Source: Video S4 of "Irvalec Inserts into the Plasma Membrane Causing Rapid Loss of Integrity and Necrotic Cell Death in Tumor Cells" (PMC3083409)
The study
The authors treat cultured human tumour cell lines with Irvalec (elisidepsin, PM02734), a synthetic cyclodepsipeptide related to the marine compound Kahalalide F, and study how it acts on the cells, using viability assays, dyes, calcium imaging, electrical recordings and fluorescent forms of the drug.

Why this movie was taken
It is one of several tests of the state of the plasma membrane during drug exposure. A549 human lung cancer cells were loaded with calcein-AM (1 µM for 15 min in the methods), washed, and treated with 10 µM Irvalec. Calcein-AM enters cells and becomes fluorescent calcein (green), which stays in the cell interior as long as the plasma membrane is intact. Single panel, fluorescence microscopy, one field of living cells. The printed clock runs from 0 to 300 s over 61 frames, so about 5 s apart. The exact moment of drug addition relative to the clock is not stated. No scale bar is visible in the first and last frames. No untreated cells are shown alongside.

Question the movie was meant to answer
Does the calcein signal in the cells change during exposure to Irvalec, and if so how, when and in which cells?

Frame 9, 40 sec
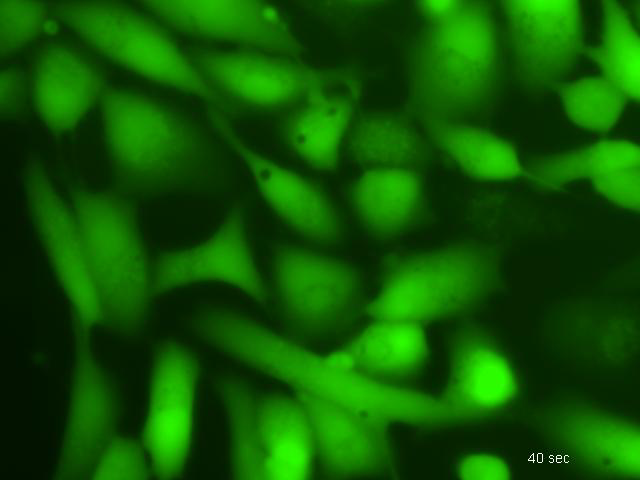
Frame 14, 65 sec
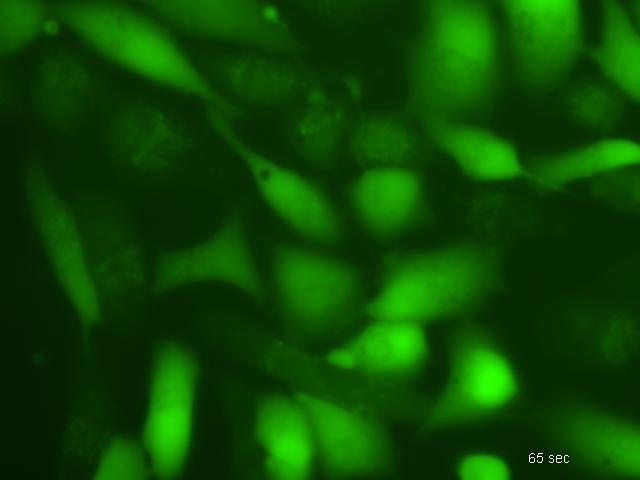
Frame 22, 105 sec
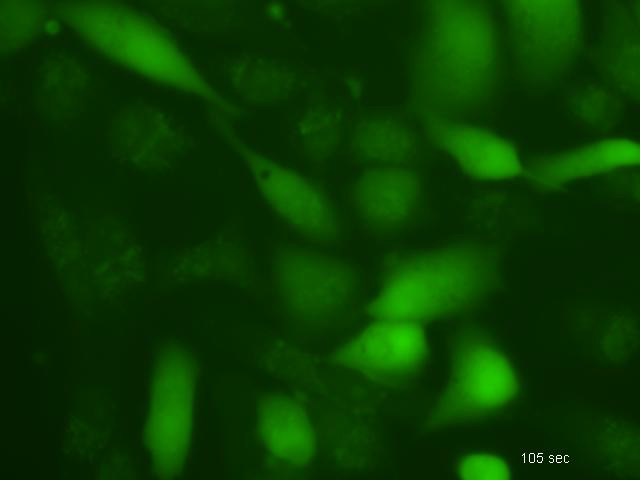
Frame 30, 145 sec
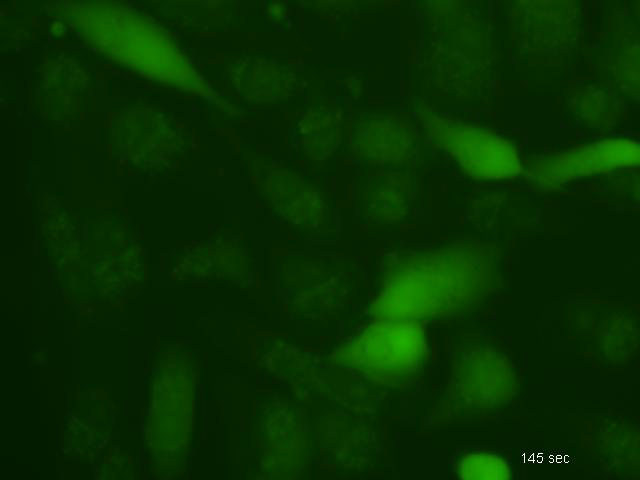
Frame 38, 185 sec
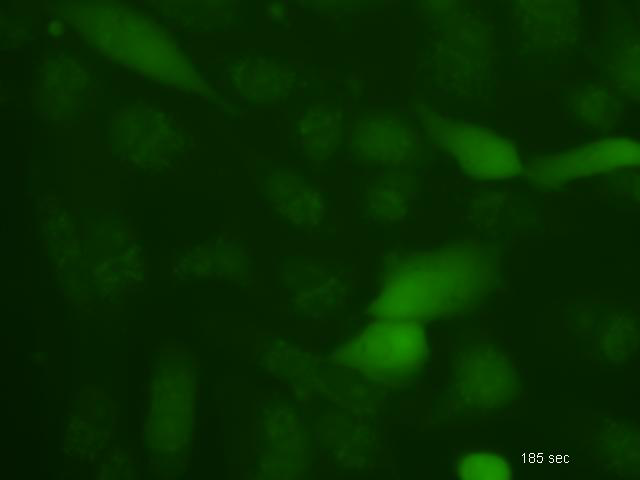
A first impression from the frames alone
Cells that fail later leak more slowly. Seen: early cells empty in about 10-25 s, many failing near 100 s take about 20-45 s, and late cells (upper-left spindle, linked spindles, bottom-edge cell) take longer still. Inference: onset and leak rate may depend on one cell property such as drug-binding lipid, surface-to-volume ratio or repair capacity, or free drug may fall as cells and plastic take it up. A purely random onset with identical lesions would not predict this trend. Bleaching lengthens or distorts late traces and is not controlled.

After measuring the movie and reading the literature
Cells that hold out longer empty more slowly
When a membrane-attacking cancer drug hits a field of tumour cells, the groups that fail later also lose their dye more slowly, and dye entering cells in two other movies shows the same link, with the cause untested.

Irvalec breaks the plasma membrane of A549 cells within minutes, and cells in one dish do not fail together. The first reader saw that later failures look slower. This is confirmed, but its cause could not be tested: no movie refreshes the drug, measures drug or lipid per cell, or shows untreated cells for bleaching.

In 33 of 36 cells, half-loss time and emptying time rise together (rho 0.89). Median emptying is 13 s in the first 14 cells, 26 s in the next 16 and 58 s in three late ones. Inside the 70-130 s group alone (n=11) the link is not clear, so it separates groups rather than ranking every cell.

Bleaching was the main worry. Emptied and late intact cells fade mostly at 0.002-0.005 /s. Simulated cells with random onset and unrelated leak rate do not give the trend until bleaching reaches about 0.007 /s. The trend also holds in unsaturated cells, other ROI sizes and two gammas, and falls to 0.73 uncorrected.

The strongest support is dye moving the other way. In Video S3 propidium iodide fills later nuclei more slowly (rho 0.57, 83 of 110 positive nuclei; null limit 0.12), though the left third is weak (0.39, p=0.06). Video S5 without zinc agrees (rho 0.72, 35 of 49 regions; no null run).

Leak accelerates within all 33 measured cells, and a curve stretched to each cell's half-time fits better than a shifted one. This suits lesions building up at a cell-specific pace, in line with the authors' idea of assembly beyond a critical concentration. But the best curve is very steep and starts before the clock, one early-slope window failed to predict failure time (n=8), and the stretch is incomplete unless exposure began near 0 s. I put this cause at about 50%.

Drug depletion is the main rival. In S3, rise time does not follow local arrival (rho 0.06), and at equal clock onset the earlier-reached side rises more slowly; yet lag predicts rise no better than clock time beyond error. Local dose also remains open. In S4, position, neighbours, footprint and brightness do not predict failure time.

Figure 2 shows this experiment as two stills and population curves; Figures 3 and 4 add population data. Per-cell timing is not reported in what I read. A bacterial study gives the nearest single-cell onset and duration relation. What is new is the Irvalec case, with dyes in both directions.

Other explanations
1. Free-drug depletion or a common slowing with the clock, about 20%. For: late cells are slower; no drug refresh is described. Against: in S3 (83 nuclei) rise does not follow local front time (rho 0.06); it follows lag behind the front (0.64) and clock onset (0.57), but that difference is not significant (CI -0.08 to 0.22). At fixed clock onset, nuclei further right, where failure begins earlier, rise more slowly (partial 0.41, CI 0.19-0.60), opposite to a pure clock effect. The front is inferred from the cells, so not decisive. Not tested in S4.
2. Local dose or mixing, about 15%. For: the S3 sweep (onset vs x rho -0.51, n=110). Against: S4 onset has no trend with x or y (0.16, 0.14; 37 ROIs), and neighbours are no more alike than chance (p=0.54, 36 cells). Fine-scale differences not excluded.
3. Bleaching, haze, clipping or fit coupling, about 5%: see nulls, and PI movies where signal rises. Bleaching of 0.007 /s would imitate S4 but not S3.
4. Cell size or shape, about 5%. Footprint (rho 0.07) and elongation (0.16) in 20 interior cells, and brightness (-0.01, 37 ROIs), do not follow t50. Height, volume and the direct link to leak rate untested.
5. Identical lesions at random times: not consistent with the nulls. About 5% left for other causes, including repair.

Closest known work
Nearest: PMC13628624 (passages opened), per-cell PI onset and duration in bacteria under photodynamic treatment. Its final-time-vs-onset slopes exceed 1 (E. coli 1.40-2.46), which I take to imply longer duration with later onset. What remains new: the same relation in Irvalec-treated human cells, over seconds, with dyes moving in both directions.
PMC3083409 (passages opened): same movies, population kinetics only.
PMC4608773 (passages opened): glycosylceramide needed across cell lines; no per-cell kinetics seen.
PMC12663178 (passages opened): E. coli PI uptake rate falls with distance from a cavitation event.
PMC8720079 (passages opened): gasdermin E changes population kinetics; no onset-rate relation seen.
PMC8778525 (passages opened): lag then lysis in toxin-treated red cells, population level.
PMC9457685 (not opened; abstract): perfringolysin pore steps on dye-loaded liposomes.
The search covered titles and abstracts of open papers only.

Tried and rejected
Drift, splices, irregular clock: none found. Saturation, haze, bleaching, gamma, ROI size: trend survives, weaker uncorrected. Spatial gradient and neighbour similarity in S4: none. Area, elongation, brightness: no relation to t50. A cluster emptying at 108-121 s was not tested further; the latest cells show no step then. Zinc panel of S5: two PI-positive cells, only one near plateau, rising over about 13 frames (read by eye) against about 3 without zinc: n=1, no conclusion. Random-onset null does not reproduce the trend at observed bleaching. Drug refresh, labelled drug, volume and untreated-cell tests cannot be run on these files.

